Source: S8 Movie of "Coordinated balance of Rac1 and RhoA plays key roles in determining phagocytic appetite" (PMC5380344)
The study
The authors use FRET biosensors, mutants and a Rho-kinase inhibitor to ask how the GTPases Rac1 and RhoA behave in phagocytes taking up dying cells or mimics of them. Here the phagocytes are L/Stab-2 cells, L cells stably expressing the phosphatidylserine (PS) receptor stabilin-2.

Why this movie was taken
To follow RhoA activity around individual targets. The cells carry a membrane-anchored intramolecular RhoA FRET probe (Raichu-RhoA/K-Ras-CT) and were given damaged, PS-exposed red blood cells; no inhibitor is mentioned. Panels are unlabelled: the left appears to be phase contrast, the right the FRET/CFP ratio of one phagocyte in pseudocolour (eight colours, red to blue; towards red should mean a higher ratio, i.e. more active RhoA). The authors take a target's change from light to dark in phase contrast as closure of the phagocytic cup. Frames were recorded every 30 s; the file has 37 frames, about 31 distinct. No clock or scale bar is visible.

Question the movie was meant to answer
Does RhoA activity change around a target during its engulfment, and if so where and when?

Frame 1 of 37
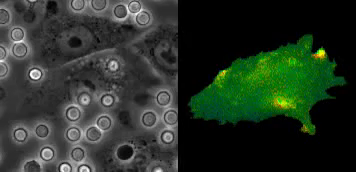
These L cells are fibroblasts turned into phagocytes by stabilin-2, which recognises PS on the outer membrane of the damaged red cells. Once a red cell is bound, the phagocyte must push actin-rich membrane around it and close the cup. In other phagocytes Rac1 drives that extension, while RhoA, through Rho-kinase and myosin, promotes contraction and often opposes uptake of dying cells. The Raichu probe sits at the membrane, and its ratio reports the local balance between RhoA's activators and its inactivators. The test is whether that balance shifts around one target, and whether it does so before, during or after closure.

The phagocyte is now flat and spread, with several red cells on or beside it. Those over its body and margin still have light centres, so by the authors' criterion their cups are open. RhoA activity is modest across most of the membrane but already higher in a few patches: at two places along the margin, at the tip of a thin process, and near the nucleus. If the panels are in register, the patch near the nucleus lies close to a bound red cell and one marginal patch close to another. The others have no obvious target, so they may reflect edge contractility, and one frame cannot tie RhoA to uptake.

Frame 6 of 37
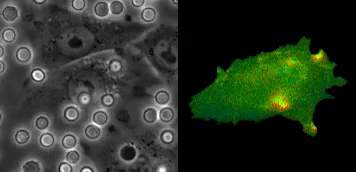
RhoA activity is spreading beside one red cell, the one near the lower margin of the phagocyte, while its cup still appears open. The patch there has grown by about half, from a short band into a rounded zone slightly wider than the target. With the panels in register, the zone overlaps the side of the red cell that faces the nucleus rather than surrounding it. That red cell keeps its light centre, so RhoA can be raised locally before closure, probably through activators recruited at the stabilin-2 contact. The ratio across the cell body also rose slightly, in a single step after the first frame, and then held, so the later spread of the patch is local.

Contact alone does not guarantee sustained activity. At the far left margin the patch beside another light-centred red cell faded within the first few frames, and a small, low-activity protrusion then appeared there. A weaker spot over the red cell on the upper body has become a little clearer. The upper-right edge and the process tip stay active without an obvious target, which fits ordinary edge contractility. No target has darkened yet.

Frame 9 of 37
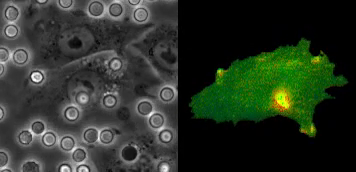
RhoA activation is strengthening and spreading beside the lower-margin red cell, whose cup still looks open. Over about 1.5 min the zone grew by roughly half again, brightened and rounded up, standing out more sharply from the rest of the membrane, while the red cell kept its light centre. The zone is still centred on the nucleus-facing side of the target, overlapping only part of it, so activation is not yet symmetrical around the cup. The highest ratios now tend to lie around the patch's edge; its very bright core may partly reflect extra probe-bearing membrane in the cup wall. Steady build-up at one target suggests sustained local activation, probably in membrane at the contact, where Rho-kinase and myosin could tense the cup. Whether this aids closure or holds it back cannot be judged yet.

The small protrusion beside the far-left red cell, low in activity at first, has now turned active, so RhoA there fluctuates rather than having simply switched off. The weak spot over the upper red cell has become diffuse, and the target-free upper-right edge has quietened. Activation is therefore not synchronised across targets, arguing for local control.

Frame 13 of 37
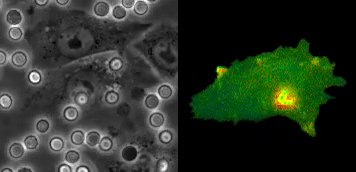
The phagocyte keeps RhoA active at the lower-margin target and is now drawing that red cell inward while its cup still looks open. Over about 1.5 min (one frame is a repeat) the target shifted by about a third of its own diameter away from the margin, and the active zone moved with it, so RhoA activation is tied to the target rather than to a fixed patch of edge. The zone also changed from a solid patch to an uneven ring, strongest on the side facing the cell margin, with a lower ratio at points in its core. This suggests that activators now act mainly along the cup wall or rim, where Rho-kinase and myosin could tighten it. Whether that tension moves the red cell is a guess; actin-driven membrane flow could do the same.

The far-left protrusion has become more active, whereas the process tip has weakened. Two light-centred red cells near the nucleus still show no comparable zone, so overlying the phagocyte is not enough to activate RhoA. No target has visibly darkened.

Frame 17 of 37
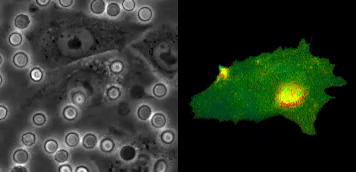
The phagocyte is strengthening RhoA activation and bringing it fully around the lower-margin target while its cup still looks open. Over about 1.5 min (one frame is a repeat) the active zone spread well beyond the red cell's width and rounded up. It also moved farther than the target did, so a zone that had been offset toward the nucleus is now nearly centred on the red cell. This fits a cup wall extending from one side to surround its target. The highest ratios form a rim, strongest toward the cell margin, around a brighter core of somewhat lower ratio. The target moved slightly further inward and kept most of its light centre. The brighter core probably reflects more probe-bearing membrane wrapped around the target, while the rim fits RhoA being most active where the cup wall advances or tightens.

The process tip and the upper-right spot have faded, so the rise is not cell-wide. The far-left protrusion stays active, and its red cell, which has abutted that margin since the start, has hardly moved.

Two faint dark discs lie within the phagocyte's outline and show no RhoA zone. They lack the near-black tone of engulfed red cells and shift position, and in the matching Rac1 movie similar discs drift over cell-free ground. They may be red cells that have lost haemoglobin rather than phagosomes, so they say little about RhoA after closure.

At a neighbouring phagocyte a red cell is losing its light centre, but RhoA there is not shown.

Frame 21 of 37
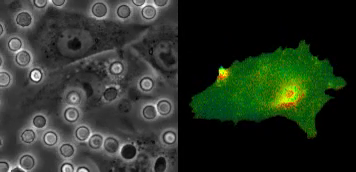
The phagocyte now appears to be closing its cup around the lower-margin target, and RhoA activity is beginning to fall as it does so. Over about 2 min the red cell lost its light centre in steps and is now dark grey, partway through the change that the authors take as closure. The broad active zone was at its largest while the target was first dimming, then shrank to a small central focus, a faint ring and an arc toward the cell margin. RhoA therefore peaked early in darkening and has only started to decline. Inactivators may be acting as the cup seals, and part of the loss could come from membrane unfolding from the cup wall.

On the neighbouring phagocyte, the red cell that was dimming is now mostly black, and another, next to an already dark one, has begun to grey. Both lie outside the cell whose RhoA is shown, so they cannot tell whether darkening can occur without a RhoA zone.

The far-left protrusion shortened into a compact, more active knob while its red cell stayed light, so the decline is local.

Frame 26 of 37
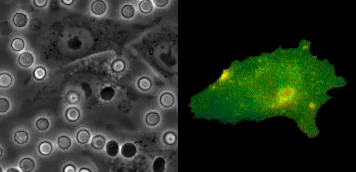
The phagocyte is probably completing closure of the cup around the lower-margin target, with RhoA activity winding down in step. Over about 2 min (one frame is a repeat), the red cell went from dark grey to nearly black. Meanwhile the active zone lost its broad halo and most of its marginal arc, leaving a weaker, roughly target-sized core and ring with about half the peak signal. RhoA was therefore highest before darkening was complete and is declining gradually, perhaps as inactivators gain ground or cup membrane disperses. Some activity persists, probably at the new phagosome's wall.

At the far left, the active knob has retracted into the cell edge and weakened slightly, while its still-light red cell moved inward with the edge, as if attached to it, though drift is possible. New spots in the lower-right process and at the upper-right tip have no visible target, so local RhoA activation is not unique to uptake. The second red cell on the neighbouring phagocyte has also become nearly black, but RhoA there is not shown.

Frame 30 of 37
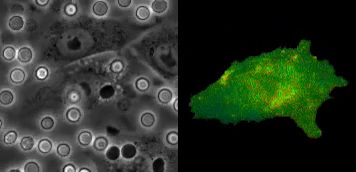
The phagocyte has largely dismantled the RhoA zone around its lower-margin target, and the red cell stays nearly black, consistent with a closed cup. Over about 1.5 min (one frame is a repeat), the ring and core faded stepwise into a weak, diffuse streak, offset toward the cell margin. About half of the peak signal had already gone while the target was still darkening, and this interval removed a smaller further part. RhoA decay therefore runs through closure rather than waiting for it. Inactivators probably now outpace activators at the new phagosome, although probe loss from its wall or membrane dispersal could also lower the signal. The cell body has become slightly more mottled, so RhoA has not shut down everywhere.

At the far left, the edge patch has weakened and flattened along the margin while its red cell moved slightly closer and kept its light centre. RhoA can thus rise and fall beside a target without visible closure. The spot in the lower-right process also vanished, after about 2 min, as expected of brief edge activity.

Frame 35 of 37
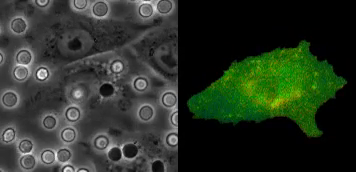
The phagocyte keeps a small remnant of RhoA activity beside its new phagosome, although the zone around the target itself is gone. Over about 2 min (one frame is a repeat), the diffuse streak narrowed to a compact band on the marginward side of the red cell, with a fainter arm alongside. The target stayed black and became rounder, consistent with a closed phagosome relaxing into shape. The decline paused at first and then resumed slowly. The band may mark leftover contractile cortex where the cup closed, but because it continues into a rim of raised ratio around the nucleus, cell-body activity or membrane folds could contribute.

At the far left, the edge patch fell to background within about a minute, while its red cell kept its light centre and stopped approaching. That RhoA episode ended without visible uptake, probably an aborted attempt or ordinary edge activity. The light red cell near the nucleus shifted inward, still without its own RhoA zone, so movement over the phagocyte does not require one.

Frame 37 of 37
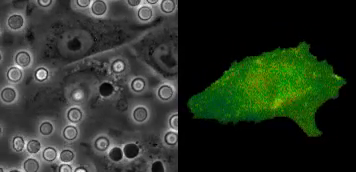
The phagocyte is letting its last RhoA remnant fade beside the closed phagosome. Over about 1 min the band on the marginward side weakened to a small spot and a faint arm, while the target stayed black. Raised ratios around the nucleus became diffuse rather than outlining a target, so they probably reflect general cell-body activity. A small active patch appeared at the cell's right tip in the last frame only, with no red cell directly on it, and resembles earlier brief edge activity.

The faint disc beside the phagosome is one of the two present since the start and still has no RhoA zone. Whether it was ever engulfed is not shown.

Across the movie, RhoA rose beside one target while its cup was open, came to surround it, peaked early in darkening, and decayed through and after closure. That ties activation to cup formation and closure, but one clear uptake without inhibition cannot show whether RhoA helps or restrains it.

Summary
L/Stab-2 cells bind PS-exposed red cells through stabilin-2 and wrap them in an actin-rich cup, while RhoA can locally tense the cortex. Times here count distinct frames at 30 s each, so they are approximate. At the start, RhoA was modestly active across the phagocyte, with a short patch beside the red cell near its lower margin. By about 3.5 min (frame 9) this patch had more than doubled in area, mainly on the nucleus-facing side of the open-cup target. At about 5–6.5 min (frames 13–17) the active zone became a ring, followed the red cell inward and came to surround it. It was strongest around 7–8 min (frames 18–20), as the target began to dim. The red cell was partly dark by about 8.5 min (frame 21) and nearly black by about 10.5 min (frame 26), when RhoA was at about half its peak. Only a streak remained at 12 min (frame 30) and a small spot at 15 min. Other patches rose and fell independently, one beside a red cell that never darkened.

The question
Partly answered. RhoA activity does change around a target. It rises beside the bound red cell while its cup looks open (frames 1–9), surrounds it and peaks early in darkening (frames 13–20), then decays during and after darkening (frames 21–37). The timing and location are clear for this one uptake. Generality is not, because other red cells over the phagocyte neither darkened nor gained a comparable zone, and some patches had no target. Two more red cells darkened on a neighbouring phagocyte, but its RhoA is not shown, so they neither support nor contradict the link. Without inhibition, the movie cannot show whether RhoA helps closure, restrains it or merely accompanies it.

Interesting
1. The engulfed red cell looked angular while darkening (frame 21), then became more elongated (length to width about 1.2 at frame 26, 1.4 at frame 29) and was nearly round by frame 35. It was most elongated when RhoA had already fallen to about a third of its peak, so this shape change does not simply follow RhoA-driven squeezing. In macrophages taking up antibody-coated targets, cup actin constricts the target (PMC8585483), and something similar may occur here. Confidence is low, since red cells can change shape themselves. Deformable PS-coated beads, with and without Rho-kinase inhibitor, would test this.

2. At the far left, a RhoA-active protrusion formed, became a knob and retracted as the red cell abutting it moved slightly inward with the edge, without darkening. This could be an aborted capture. Confidence is low, because drift and ordinary edge contraction also fit. A membrane marker, longer recording and red cells without exposed PS would help.

3. Outside the imaged phagocyte, what appears to be one neighbouring cell already held a dark red cell and gained two more, one black by frame 23 and one, beside the first, by frame 27. A phagocyte may keep its capacity after one meal, and may also reuse an uptake site. Confidence is moderate for repeated uptake and low for site reuse, since the two new sites lay apart. Tracking many uptakes with stabilin-2 and RhoA reporters, against randomised positions, would test it.

